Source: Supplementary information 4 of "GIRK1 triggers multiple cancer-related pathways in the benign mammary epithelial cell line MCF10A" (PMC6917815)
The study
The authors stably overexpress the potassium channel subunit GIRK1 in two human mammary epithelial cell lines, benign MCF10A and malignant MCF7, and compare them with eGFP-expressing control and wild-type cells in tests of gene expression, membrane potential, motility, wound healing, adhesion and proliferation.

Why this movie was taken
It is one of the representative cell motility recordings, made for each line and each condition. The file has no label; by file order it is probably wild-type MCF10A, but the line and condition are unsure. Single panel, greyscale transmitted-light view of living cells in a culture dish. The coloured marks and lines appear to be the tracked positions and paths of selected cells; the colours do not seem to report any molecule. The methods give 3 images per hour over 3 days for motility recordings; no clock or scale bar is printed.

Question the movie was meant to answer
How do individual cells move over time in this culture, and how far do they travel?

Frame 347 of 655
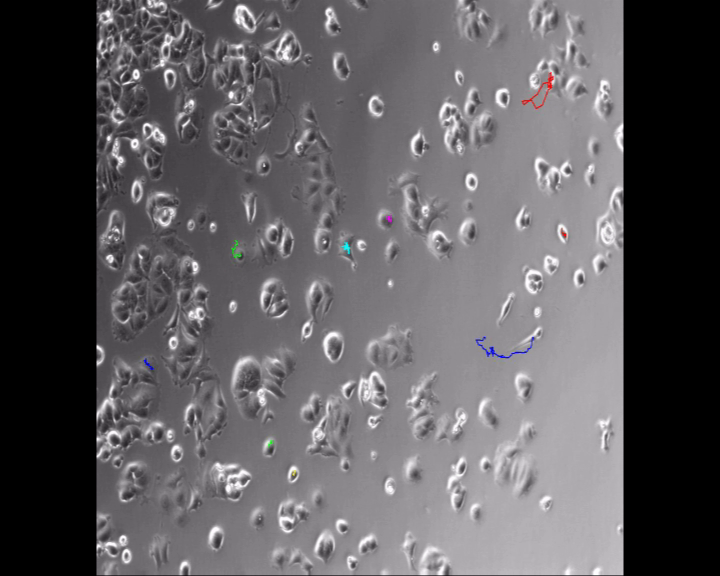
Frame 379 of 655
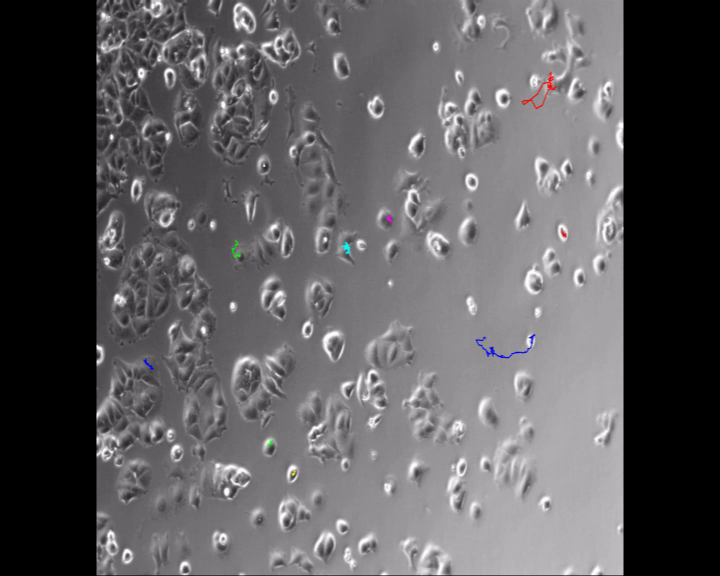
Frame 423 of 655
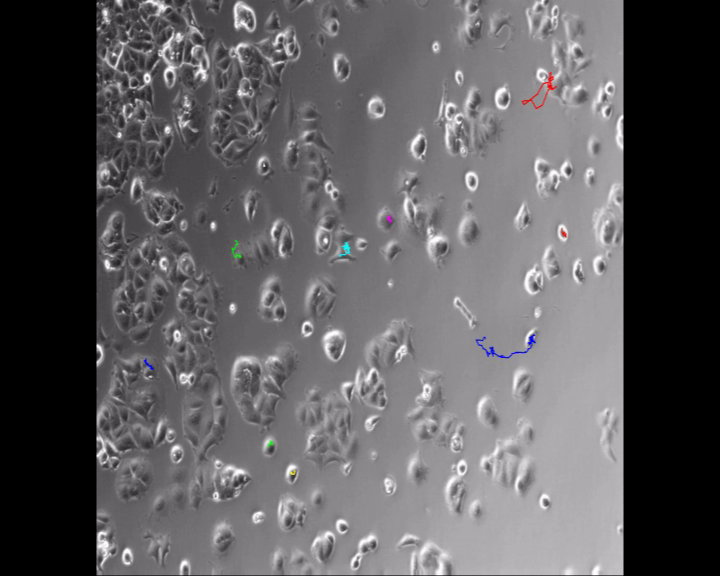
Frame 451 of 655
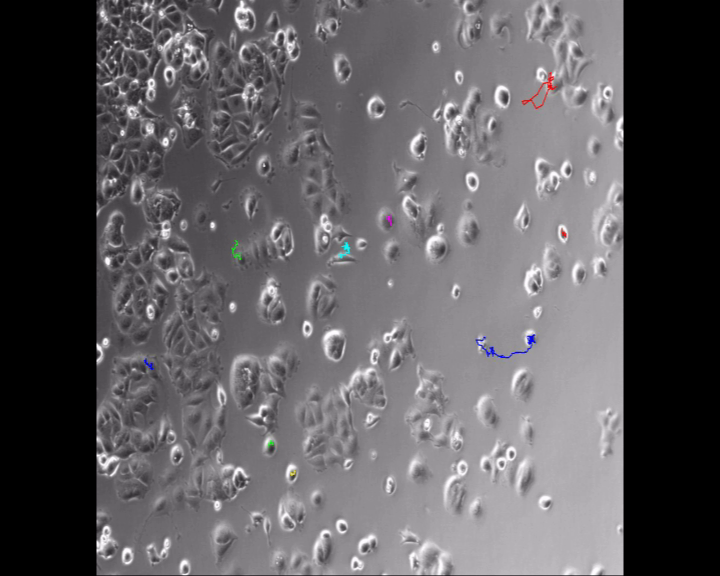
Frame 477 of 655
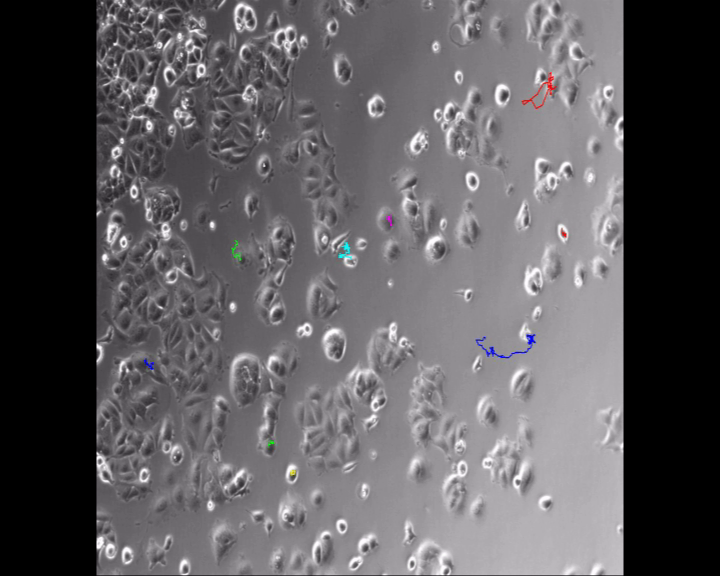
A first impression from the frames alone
Small fragment-like pieces shed from an island crawl, split, then persist on bare dish to the end. Seen: a thin patch leaves the upper-left island (337-347), sits like wings on the narrow cell's tip (356), then separates into small angular pieces (374-393). These keep changing shape (elongated, angular, dumbbell) and move little after about frame 486, but two pieces are still there at 655: one star-like, one rod-like. None shows the bright domed body that nucleated cells have here. Established: cell fragments without a nucleus can crawl by actin assembly. Inference: these are cytoplasts that outlive their motility. If the stated 3 images per hour holds, about 300 movie frames is roughly a day, long for a cell fragment. Their slow loss of motility could report how long adhesion and actin machinery lasts without new transcription.

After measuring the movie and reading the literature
Two small cell pieces persist about a day
In one event in one movie, a thin patch at the edge of a group of breast cells was pulled apart against a neighbouring cell, and two of its pieces, probably lacking a nucleus though no nuclear stain was used, stayed on the dish for about a day, changing shape for most of that time.

No nuclear stain, viability dye or transcription block exists for this movie, so the central claim, long-lived cytoplasm without a nucleus, is inferred from shape and size in one event.

The event itself is real. Of 655 frames, 175 are distinct images, about 58 hours at the stated rate. A thin grey patch appears at the edge of the upper-left island at 329-337 and meets the tip of a narrow fixed cell at 351. It is drawn out to both sides, thins to a thread and parts by 369-373. The right part moves to a domed cell. The left part splits by 397 into a star, a rod and specks. How the patch left the island is not resolved.

Two of two measured pieces, of at least three, are present at the end, about 24 hours after the second split. Early on they are not inert: successive outlines overlap by 0.57 (star) and 0.58 (rod), against 0.85 for a stationary neighbour, with drift of 0.07 px per image. The rod is most active at 487-570, then shortens and falls to background. The star stops travelling but changes its arms until about 615; its later excess over background is small (2.20 against 1.04-1.65), and late overlap does not separate it from the frozen rod. So loss of motility at 486 is too simple, and only the rod clearly persists after becoming inactive. It may be dead.

Missing domes do not prove a missing nucleus: one domed cell in MOESM3 becomes dark and angular and stays so. Better evidence is division of one patch into at least three pieces without rounding, and a rod only 2-5 px wide against 5-6 for a neighbour's dark centre. Against it, the star's dark area grows from 23 to 66 px, so the star could hold a small nucleus.

Day-long survival was seen in none of three other motility movies, inspected by eye. Two show short-lived pieces, one blebbing away within about five hours. Path lengths suggest that the main movie is MCF7, not MCF10A.

The passages, supplements and Figures 4, 6 and 7 do not mention the pieces; Figure 5 was read only by caption. The nearest opened paper describes fragmentation of infected endothelial cells, and movement without a nucleus is established. What remains is one timed spontaneous example. The lifetime clock is untested; nuclear dye and many fragments of known size would decide it.

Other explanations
1. The star is a small thin nucleated cell and the others are its torn-off arms: about 25%. For: in MOESM3 1 domed cell with a bright centre spreads into a three-armed, angular body and stays angular to the end, so lack of a dome does not prove lack of a nucleus; the main star's dark area grows. Against: that cell's footprint is 289-472 px (dark plus bright), the star's 125-168.
2. Inert debris: rejected for 2 of 2 pieces before about 570; possible for the rod after 570, and not firmly excluded for the star after about 615.
3. Fragments of a dying cell: about 10%, overlapping with the above. Against: no blebbing or bright rounding before or during splitting, unlike the MOESM3 lobe.
4. Drift, focus or compression: rejected for the main event (drift 0.07 px per image; control overlap 0.85).
5. Ordinary division: under 3%; no rounding, more than two unequal pieces.

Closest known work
Nearest opened: PMC7842960 (passages). HUVECs fragment when rear detachment fails after Bartonella BepC, and fragments lack blebbing or lysis, with the phenotype stronger at 48 h than 24 h. Same: adherent fragments made by pulling apart, not by death. Differs: endothelial, effector-induced, imaged after fixation, no lifetime of single fragments in the passages read.
PMC7500557 (passages): prepared cytoplasts of REF52 and HT1080 keep their mechanics; it cites Goldman 1973 and Graham 2018 for enucleated cells that polarise and migrate in 1D and 2D (those two not opened).
Abstracts only: PMC2645504 (model of locomotion, cytofission and fragmentation); PMC12341899 and PMC6841717 (enucleated cells and amoebae); PMC13419584 (motile neutrophil cytoplasts).
Left as new: one timed, spontaneous example in a mammary epithelial line, with division at contact and two pieces followed for about a day. I found no such report, but ten searches of titles and abstracts cannot exclude one.

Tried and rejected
The automated search for small isolated dark objects gave no output, so no frequency is claimed. Two of three bare boxes were contaminated and dropped. The rod's mask broke up, so its steps (0.88, 2.08, 0.66 px) and overlap are unreliable; image sheets and intensity change were used instead. My first draft said that the star was clearly active at the last frame and the rod reached noise only at 612; both are corrected here. A faint second patch by the right island (about 305-365) seems to rejoin it, but it was not measured. The main movie's paths did not visibly match Figure 6A. No scale bar, so sizes stay in pixels.

